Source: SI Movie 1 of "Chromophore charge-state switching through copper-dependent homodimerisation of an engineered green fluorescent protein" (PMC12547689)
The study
The authors engineer superfolder GFP (mutations H148C and V206F), fuse it to the GCN4 leucine zipper, a dimerising element, and test this construct, GFP-diS2-ZIP, as a possible copper sensor in vitro and in living bacteria.

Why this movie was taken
It accompanies the single-cell imaging of E. coli making GFP-diS2-ZIP, mixed with 1 mM CuSO4 and put on a slide; preparation took about 4-5 min before imaging. Widefield fluorescence, 20x objective. The chromophore has two forms: neutral, excited near 400 nm, and charged, excited near 490 nm. Each was excited in turn (402/15 and 490/20 nm filters), with emission collected at 525/36 nm for both. Green and red are therefore display colours, presumably for the two excitation channels; the text does not say which is which. Single panel, strongly enlarged, no clock or scale bar. Images were taken every 10 s for 75 timepoints; movie playback timing is not given.

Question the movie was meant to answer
In bacteria given copper, does the signal from each excitation channel change over time, if so when and how, and does cell shape change?

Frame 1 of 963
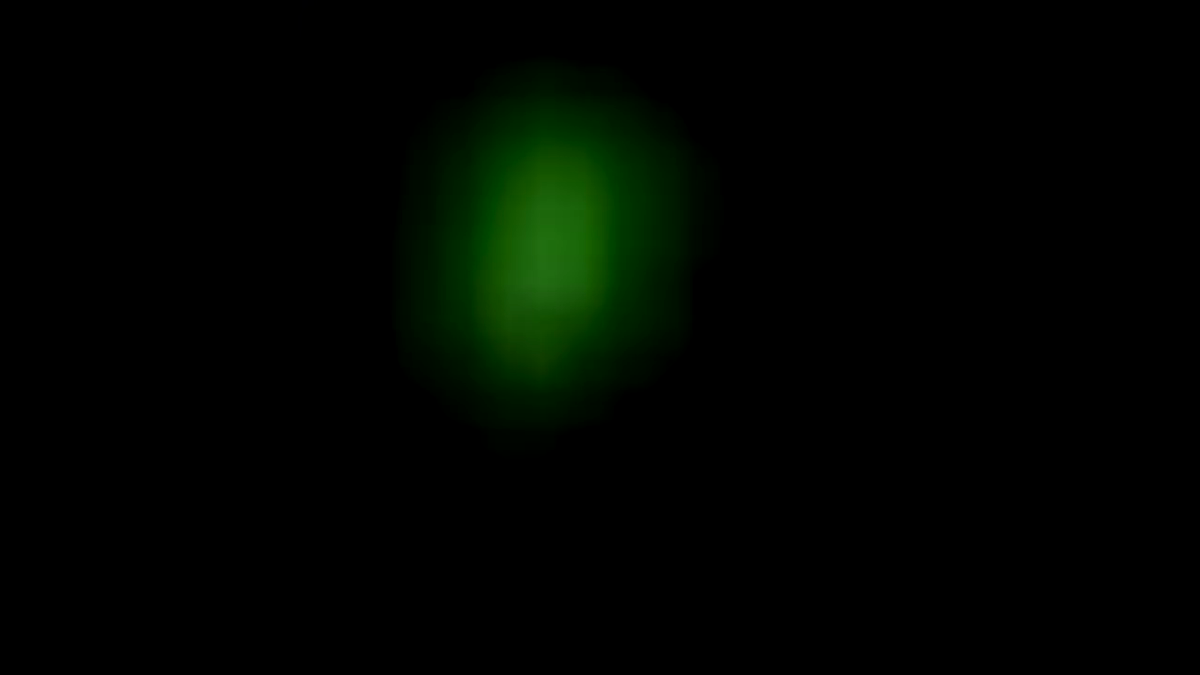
A single *E. coli* cell, or possibly an unresolved pair, carries GFP-diS2-ZIP, a GFP fusion whose leucine zipper draws two barrels together. His148 normally helps stabilise the charged chromophore; in superfolder GFP, another replacement at this site leaves mostly the neutral form, which still emits green light because it loses its proton once excited (PMC5355941). Cysteine at 148 should do much the same. Pairing brings the new cysteines near each other, so copper could plausibly bind them or catalyse a disulfide between them, shifting the balance toward the charged form. Exciting each form in turn tests this. The obstacle is physiological: copper must cross two membranes, while *E. coli* exports it and keeps its cytoplasm reducing with glutathione and thioredoxin.

The cell already contains folded, mature reporter, shown by an elongated glowing body consistent with a short rod. Its signal forms one continuous body with no resolved inclusions or constriction, as expected for soluble cytoplasmic protein, though a 20x objective would blur small structures. Nothing in this frame says which excitation produced the light, and the display scaling is unknown, so the signal does not reveal which chromophore form prevails. Copper has already acted for about 4-5 minutes, so this is not an untreated baseline.

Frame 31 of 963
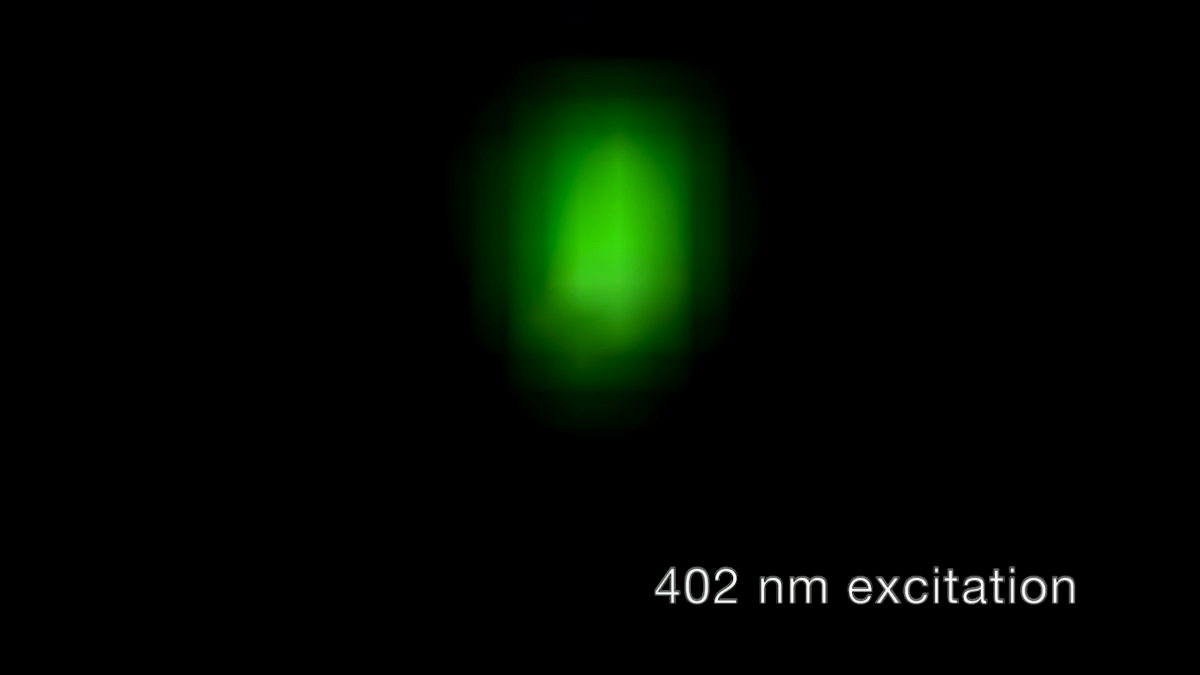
The neutral chromophore population, or the light it returns, appears to be rising in this cell. The on-screen label identifies 402 nm excitation. Over roughly the first 70 seconds of imaging, the light summed over the whole cell grows by about 60% and the core becomes nearly twice as bright.

A simple shift of neutral chromophore to the charged form should dim this signal, so the data so far do not support that model. Copper acting at the paired cysteines could instead stabilise the neutral form or make it a more efficient emitter. Copper stress that acidifies the cytoplasm could also favour protonation. New synthesis and maturation are probably too slow to explain it.

Focus is a serious rival, because the surrounding glow tightens as the core brightens. Refocusing alone should mostly gather light rather than add it, but faint outer light cut off by the display would come back as the cell sharpens. The rod also drifts and tilts back and forth, as a loosely attached cell would, so its changing outline is not evidence of reshaping. The 490 nm signal is needed to separate these.

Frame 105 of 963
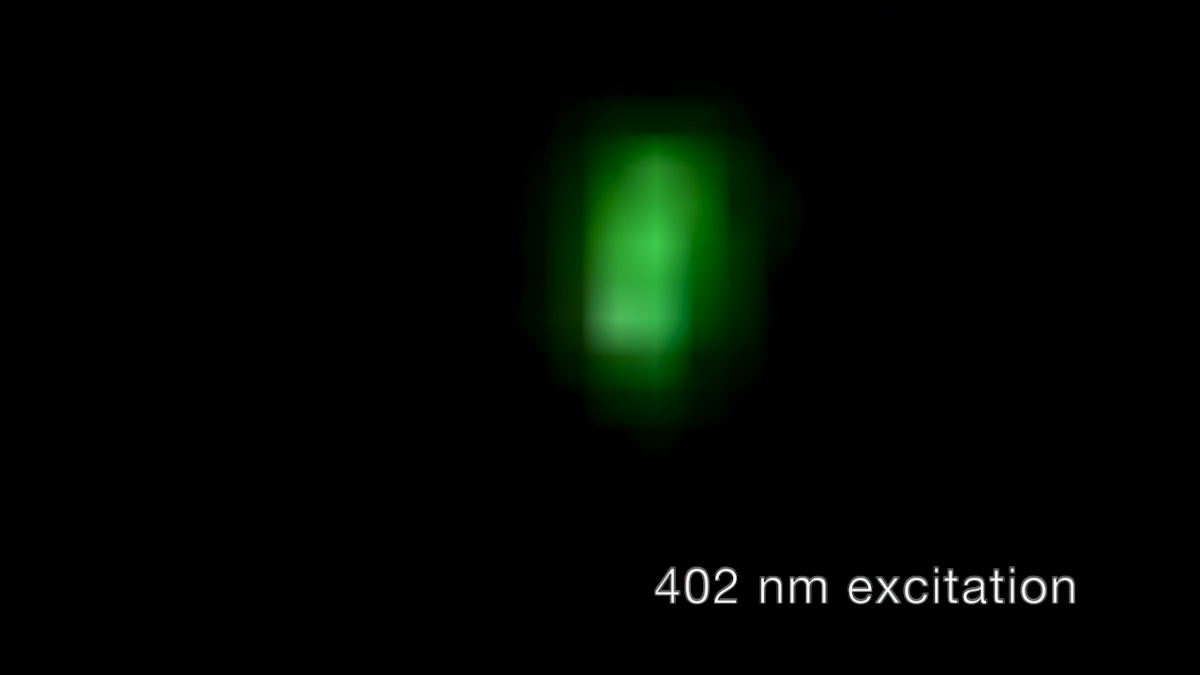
The neutral chromophore pool, or the light it returns, peaks and then starts to fall. Under 402 nm excitation the earlier rise levels off for about a minute, and from roughly the third minute of imaging the light summed over the cell declines, ending about a quarter below its peak by some 4 minutes. The core dims much less, by about a tenth, because the glow draws in around it.

The tightening glow makes focus part of the story: a sharpening cell would keep its core bright, and the display may cut off some faint outer light. It therefore makes the onset hard to place exactly. If the fall is real, the fast copper response is not over, and some neutral chromophore is being converted, quenched or bleached even while export and glutathione presumably still hold back much of the metal. Copper can quench GFP-type fluorescence, so this channel alone cannot choose. The retained signal gives no hint of major leakage of soluble reporter.

The rod tips over and returns upright while shifting only a short way. This fits jostling by a loosely held cell better than free swimming, which would probably carry it away between 10 s exposures. There is no convincing change in cell shape.

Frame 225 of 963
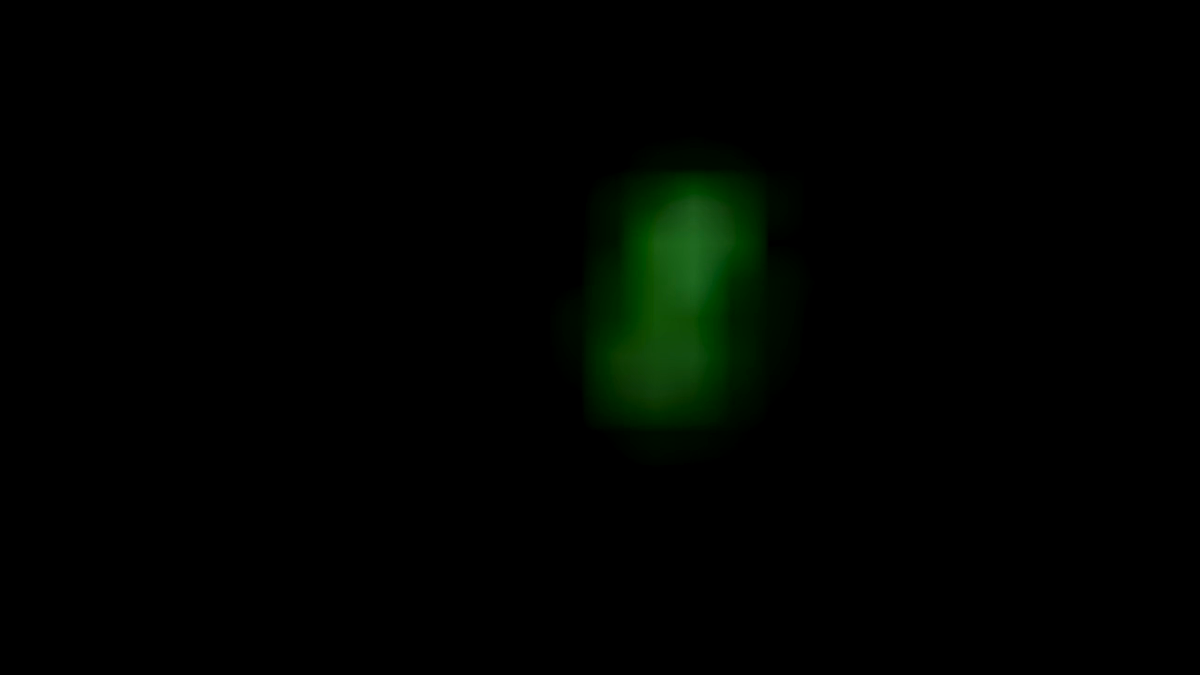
The neutral chromophore pool, or the light it returns, keeps falling: over about 5 minutes of imaging the cell loses roughly half of both its summed light and its core brightness. The loss continues almost evenly from the earlier decline, with only small pauses, assuming this is still 402 nm excitation now that the label has gone. The surrounding glow does not spread as the core fades, so defocus alone is a poor explanation.

A smooth fall of this kind fits copper acting progressively on the paired cysteines and shifting chromophores to the charged form, at a pace set by entry, export and thiol buffering. Copper quenching fits equally well. Photobleaching also fits better than it would if the fall had begun after a long plateau, because the early rise could have hidden its start. The gradual loss argues against sudden lysis, though not slow leakage. A rise under 490 nm would separate a shift from loss.

The body now looks two-lobed, with the lower lobe dimmer. This is probably two touching cells or a partly divided one, since overall length barely changes.

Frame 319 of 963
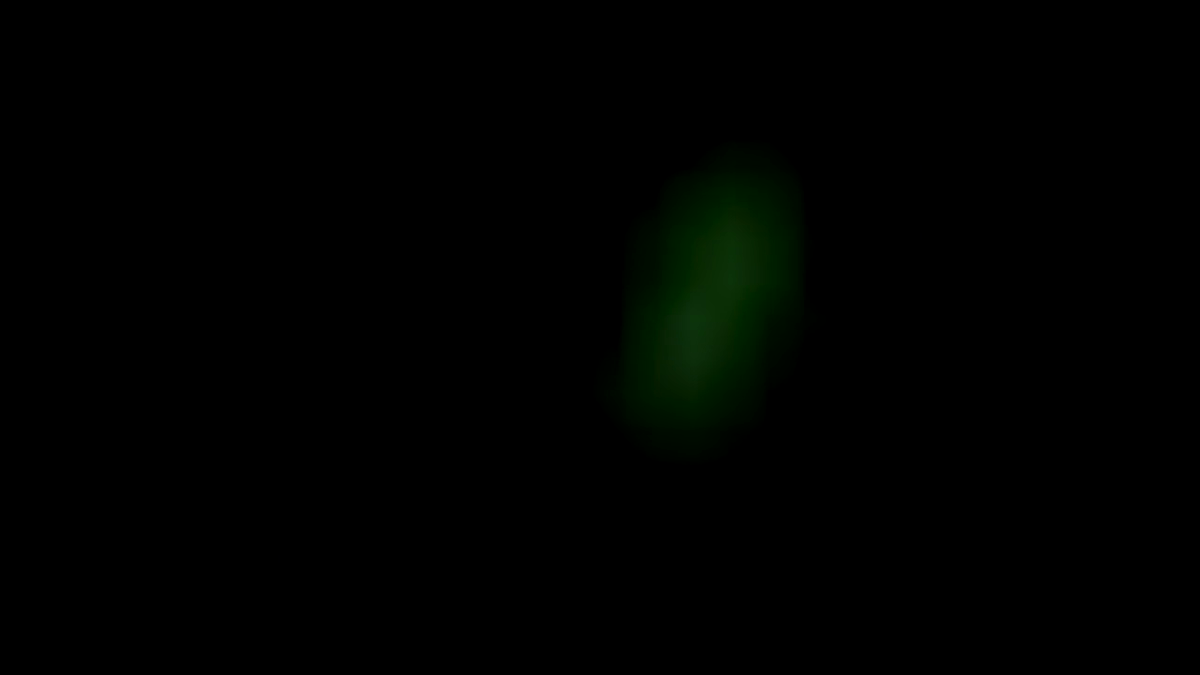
The neutral chromophore signal keeps draining from the cell until about a fifth of its peak is left, assuming excitation is still 402 nm. The decline is sustained, with no recovery beyond moment-to-moment flicker, and both ends fade within the same body outline. Whatever drives it therefore acts throughout the cytoplasm, as expected if copper reaches a soluble, diffusing reporter. Since the peak, the signal has halved roughly every 4.5-5 minutes, close to a single exponential. That would suit steady conversion to the charged form, but copper quenching and ordinary photobleaching can give the same curve, so its shape does not choose. The loss is too persistent to blame on tilting or focus alone.

Reporter leakage remains possible, since escaped protein would dilute invisibly, but the remaining glow still traces a rod, with no abrupt emptying. The two lobes come and go and end as one smooth, tilted rod with similar ends, so my earlier reading of two cells or a partial division was too strong. Cell length shows no clear change, though at this brightness small reshaping would be missed. Only the 490 nm signal can separate conversion from loss.

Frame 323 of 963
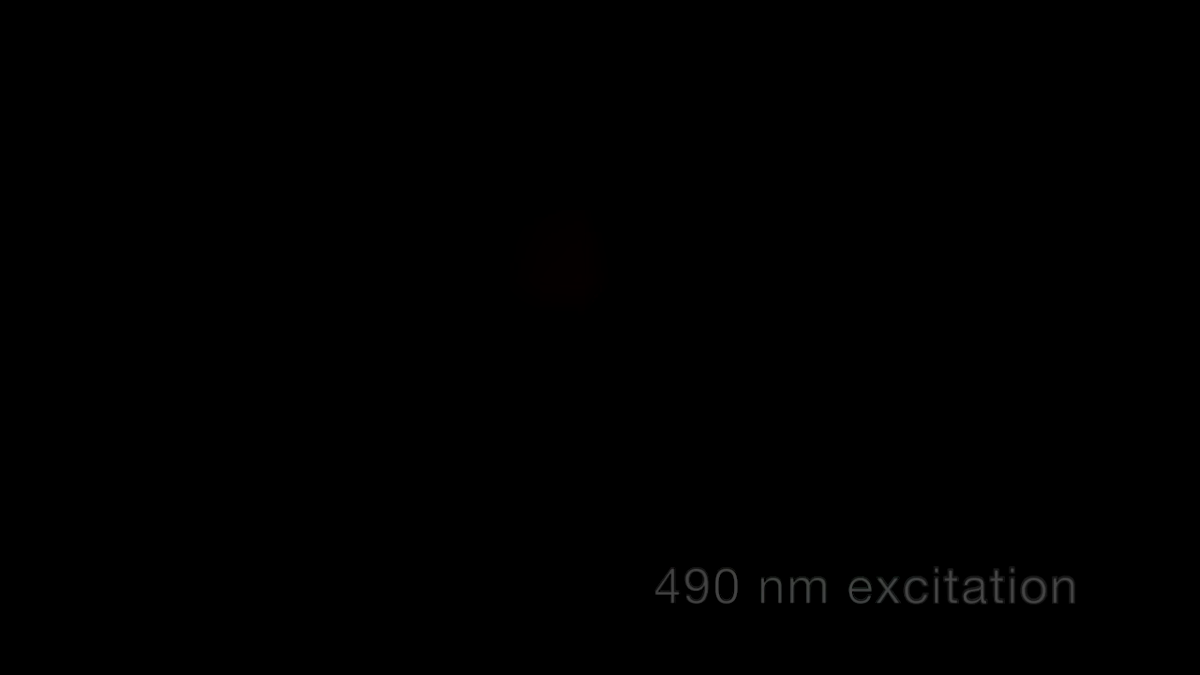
The cell is now being read through its charged chromophore: the new label marks 490 nm excitation, so the abrupt change of signal is a switch of channel, not a response by the bacterium. The movie has probably gone back to the start of the same time series. If so, this cell is again about 4-5 minutes into copper and the charged signal should be read from its early state, not as a continuation of the faded neutral one.

Only a very faint patch shows reporter emission. The label is still dim too, but in the first clip the cell was fully shown before its caption appeared, so the caption fades in by itself and the dim cell need not be a clip fade. The charged pool therefore starts low on this display. How low is unknown, because the black level may hide a modest signal. The compact outline says nothing about rounding, since only the brightest part would show.

Conversion predicts that the charged signal will rise as the neutral one falls; quenching, leakage or bleaching predicts loss in both.

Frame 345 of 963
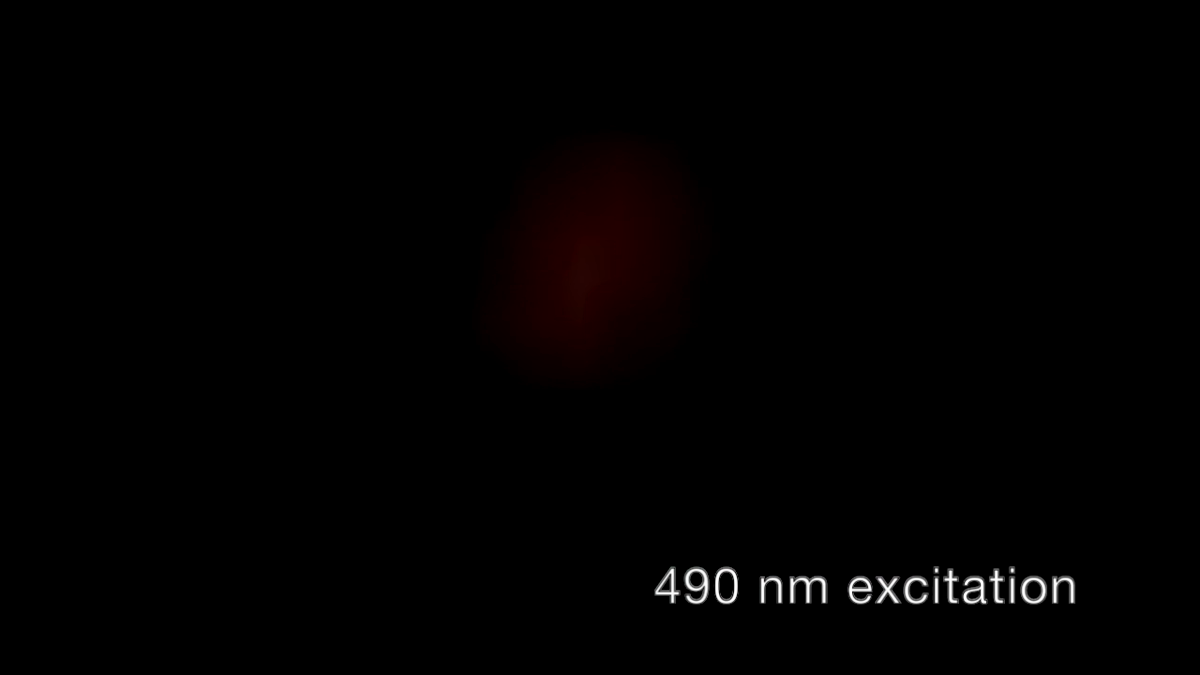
The charged chromophore is emitting from a pool that looks small at first, and its signal climbs at every exposure over about the first 50 seconds. The core brightens in successive steps and the whole body follows. Early in copper exposure, a weak 490 nm signal fits a reporter held mostly in the neutral form by loss of His148, though the black level may hide part of the early signal and the two channels' scaling is unknown.

I would not yet call the climb copper-driven conversion. If this is the same series restarted, the neutral signal was also rising over this first minute. Conversion should trade one form for the other, so a rise in both points to something shared, most simply the cell settling into focus. The glow also passes from a ragged patch to a round blur and then a tilted oval, so the loosely held cell is probably rocking through focus, not reshaping. Conversion would be clearer later, if the charged signal goes on rising at the stage where the neutral signal turned down.

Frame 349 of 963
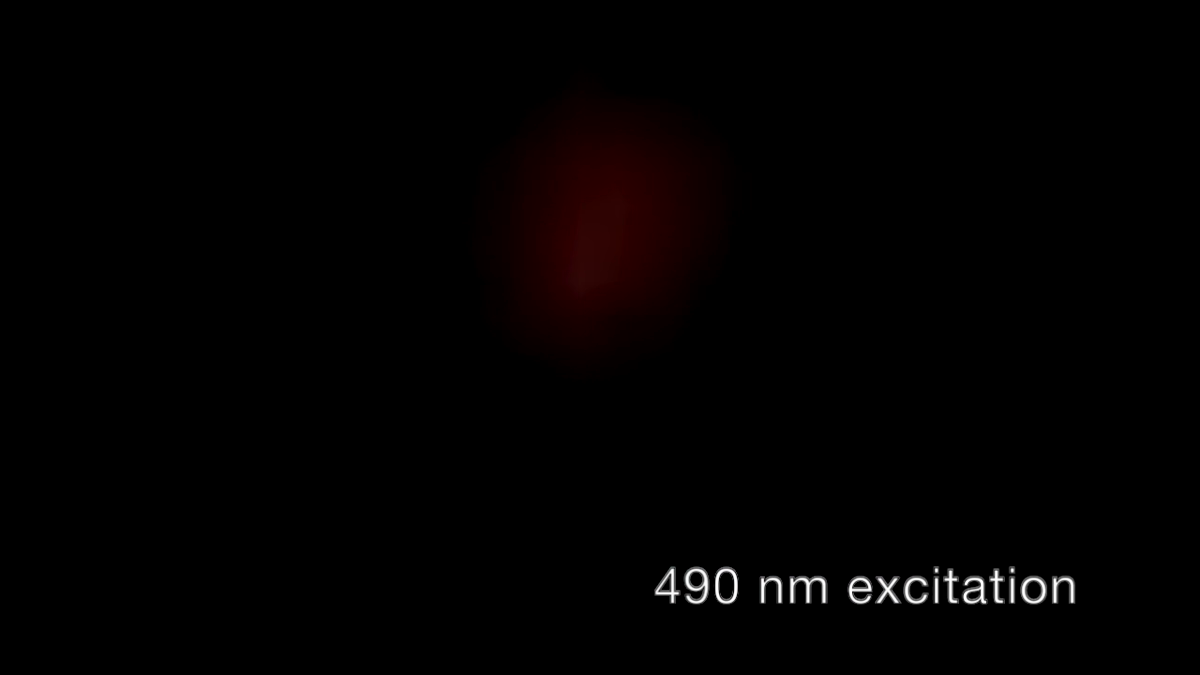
The charged chromophore gives more light again, in what is probably a single 10 s step. The core brightens and lengthens into a tilted rod, and the surrounding glow strengthens with it rather than shrinking. Light summed over the cell grows by about half. Refocusing alone would tend to concentrate light from the glow into the core, so a real gain in emission is plausible.

Part of that gain may be light that was just below the display's black level, which makes small early steps look large, and one step does not establish copper-driven conversion. If it is real, a few reporter pairs may be shifting toward the charged form while export and thiols still hold most copper back. The glow covers the same short body, with no sign of reshaping or lysis.

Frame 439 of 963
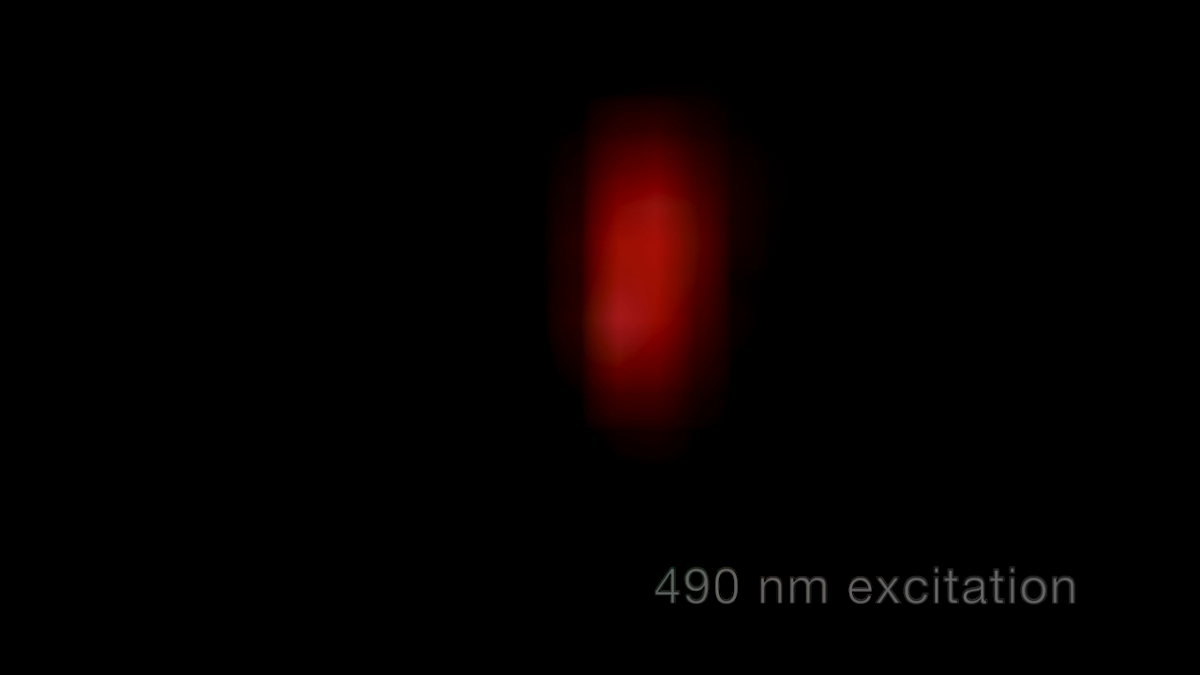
The charged chromophore population is growing strongly and fairly steadily: under 490 nm excitation, light summed over the cell rises about threefold between roughly 1 and 4.5 minutes of imaging. This is the first clear support for conversion over pure quenching, leakage or bleaching, none of which would raise this signal. If both clips share one time course, the neutral signal fell by about a quarter over this same stretch, so beyond the first minute the two forms already move in opposite directions. Copper probably reaches the paired cysteines gradually, against export and thiol buffering, and binds them or promotes a disulfide; the movie cannot say which. A rise in cytoplasmic pH could also deprotonate chromophores.

The core alone seems to jump late, in one exposure. At that moment the broad glow narrows into a rod, and most of the gain in summed light has already happened. The jump is therefore mainly the cell lying flatter or coming into better focus, not a sudden chemical step, and I would not call it elongation. Both ends keep bright signal, with no sign of lysis.

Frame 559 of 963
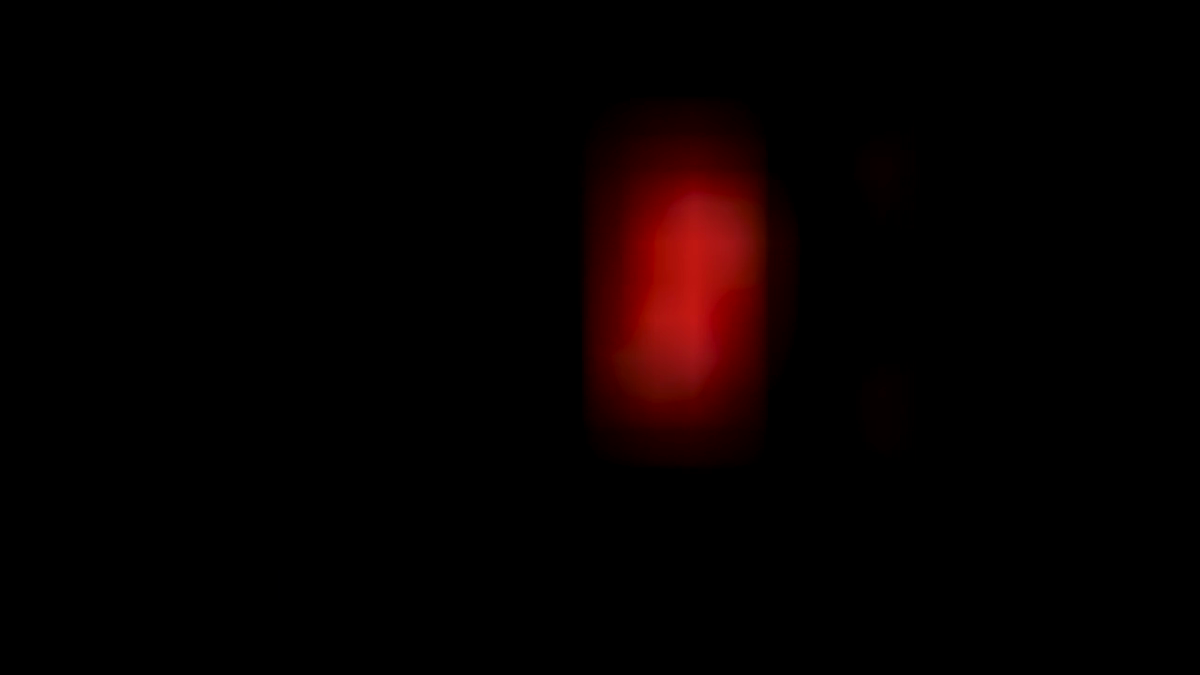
The charged chromophore pool keeps growing, but more slowly: under 490 nm excitation the summed light rises by about another third over some 4.5 minutes, with flicker between exposures, and ends near its highest level so far. If the clips share one time course, the neutral signal roughly halved over this same stretch, so the two move in opposite directions, which favours conversion over loss of reporter. The cell's small drifts and its two-lobed outline recur at matching stages in both, which supports that alignment.

The charged form gained fastest before this stretch, while the neutral form is still falling steadily, so the forms may not trade light one for one. Some quenching or bleaching could offset conversion. Repeated 402 nm light can also photoconvert neutral GFP chromophores in other variants, and a rise that began with the first exposures does not exclude it; a copper-free control would test it.

The waist now recurs, so two touching cells or a partial division becomes plausible again. The retained signal argues against major leakage, and overall length shows no clear change.

